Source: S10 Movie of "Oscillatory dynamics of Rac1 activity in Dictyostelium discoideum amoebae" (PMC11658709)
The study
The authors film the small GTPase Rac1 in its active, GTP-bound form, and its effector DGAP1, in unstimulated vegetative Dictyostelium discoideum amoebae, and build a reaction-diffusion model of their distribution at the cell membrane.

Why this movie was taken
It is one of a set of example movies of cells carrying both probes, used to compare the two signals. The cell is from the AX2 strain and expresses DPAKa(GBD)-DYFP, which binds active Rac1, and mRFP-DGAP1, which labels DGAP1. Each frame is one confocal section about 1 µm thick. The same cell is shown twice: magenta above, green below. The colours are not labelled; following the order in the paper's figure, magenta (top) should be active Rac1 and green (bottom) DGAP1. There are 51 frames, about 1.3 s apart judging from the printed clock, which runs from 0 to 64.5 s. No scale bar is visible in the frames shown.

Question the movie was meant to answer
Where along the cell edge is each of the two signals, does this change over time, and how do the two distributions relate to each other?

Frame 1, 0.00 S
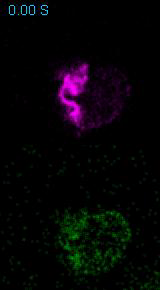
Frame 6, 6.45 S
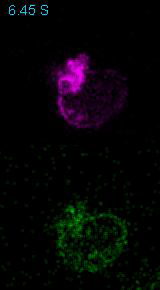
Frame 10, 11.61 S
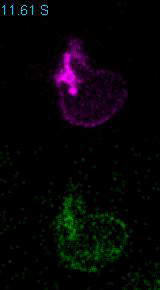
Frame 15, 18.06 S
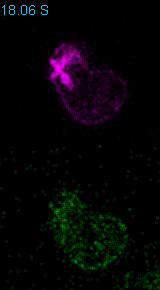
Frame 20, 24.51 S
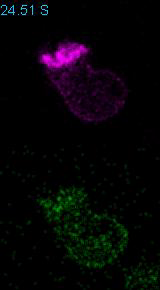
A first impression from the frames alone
DGAP1 shares the Rac1-active front throughout, while also lining the rear. Seen: mRFP-DGAP1 follows the seam (frames 8-13), fills the cap and both lobes (20-26), and lines the spike and ridge (32-48). It is at least as strong there as on the rear rim. Established: DGAP1 binds active Rac1, but in migrating cells it was described at the contractile rear. The earlier notes report that two sister recordings show the opposite, so the relation may depend on cell state or expression level. Inference: this cell may have spare Rac1-GTP binding at the front, or little cortexillin to hold DGAP1 at the rear. Stacked membrane and some YFP bleed-through remain partial alternatives.

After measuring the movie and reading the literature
DGAP1 appears at one cell's Rac1-rich front
In one amoeba the actin-regulating protein DGAP1 looks brighter in the front rich in active Rac1 than along the rear edge, the reverse of three sister cells; the source paper already reports this as a rare "in-phase" cell, and about 2-4% colour bleed-through, which could not be excluded, would remove the difference.

Two tests that could refute this finding cannot be run here: unmixing with single-label controls, and normalising to a membrane marker. What follows is what the displayed signal shows in one cell.

DGAP1 binds active Rac1, yet in most Dictyostelium cells it lines cortex where active Rac1 is low. In this cell it shares the Rac1-rich front. Green in the front area is about twice that of the same mask rotated elsewhere, in 51 of 51 frames. Along the edge, sampled 8 pixels deep, front exceeds rear in 47 of 51 frames (ratio 1.29, r 0.49); three of three sister movies show the reverse (0.68-0.87, negative r). The match is lost when profiles are shifted around the perimeter. The rear is also lined, about 1.4 times the interior.

Three measurements limit this. The outermost 4 pixels show no front excess (0.94). By the rotated-area measure S7 and S8 also exceed one slightly. Most important, subtracting only 2-3% of the Rac1 signal removes the positive perimeter correlation, and 4% equalises front and rim by another mask. The sisters tolerate that subtraction and so do not exclude it. The stated wavelengths make it unlikely if channels were scanned in sequence, but I found no statement of scan order.

The source paper already reports the observation. S10 is its in-phase example, shown and plotted in Fig 2C-E, one of 2 co-localised cells in 93, and matched to an in-phase region of the model in Fig 5A. The contrast with sister movies is the paper's own contrast between Fig 2B and 2C.

The best reading is a rare in-phase cell with DGAP1 not strongly depleted from a folded front (about 55%); bleed-through is the main rival (about 30%), stacking alone about 12%. Cause is untested: spare Rac1-GTP or scarce cortexillin cannot be judged here. The paper's explanation, high DGAP1, is not supported by this movie: it has the dimmest tagged DGAP1 of the four by noise-derived counts, whereas Fig 5A puts in-phase polarity highest. With unlabelled DGAP1 and detector settings unknown, that is a lead only. Single-label controls on identical settings, plus raw intensities of both in-phase cells, would settle it.

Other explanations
1) YFP bleed-through into a dim mRFP channel creates most of the front excess (about 30%). For: dimmest mRFP with one of the brightest Rac1* fronts; 2-4% is enough; the three sisters remain plausible after 4% subtraction (front/interior 1.02-1.35), so they do not rule it out. Against: 575 nm excitation should excite YFP little in sequential scans (established knowledge), but scan order was not found. Fine-scale green-on-magenta slope is lowest here (0.074 against 0.098-0.153) and does not discriminate. Photon scale is inferred from compressed frames.
2) Membrane stacking alone, with DGAP1 density unchanged between front and rear (about 12%). For: excess is 1.3-2x for DGAP1 against about 5x for Rac1* in the same band; no excess in the outer 4 px. Against: folded fronts in 3 of 3 sisters are not brighter than the rear edge, though S7 and S8 do exceed the rotated-mask control slightly.
3) Noise, drift or misregistration (about 3%): 51/51 frames and the shift test argue against it.

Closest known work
Nearest: PMC11658709 (opened, the source): same cell, same observation, same in-phase label. What is left as new is only a set of cautions: depth dependence, sensitivity to 2-4% bleed-through, and the low tagged DGAP1 signal against the model's high-DGAP1 regime. PMC13299636 (opened, passages): review; DGAP1 binds active Rac1 and cortexillins and is proposed to sequester Rac1; front co-localisation not described in what I read. PMC3296274 (opened, passages): IQGAP family review; no two-probe imaging in what I read. PMC2978108 (not opened, abstract only): GAPA with filamin and cortexillin.

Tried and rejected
First masks included the blur halo: rim fell below interior and perimeter r came out negative, -0.37, in this cell; both were replaced after overlay. The sister-cell bleed-through bound was meant to exclude bleed-through and did not. Fine-scale slope could not separate bleed-through from shared structure. Perimeter unmixing showed the positive sign is lost at 2-3%. Fig 4C numbers were not legible.

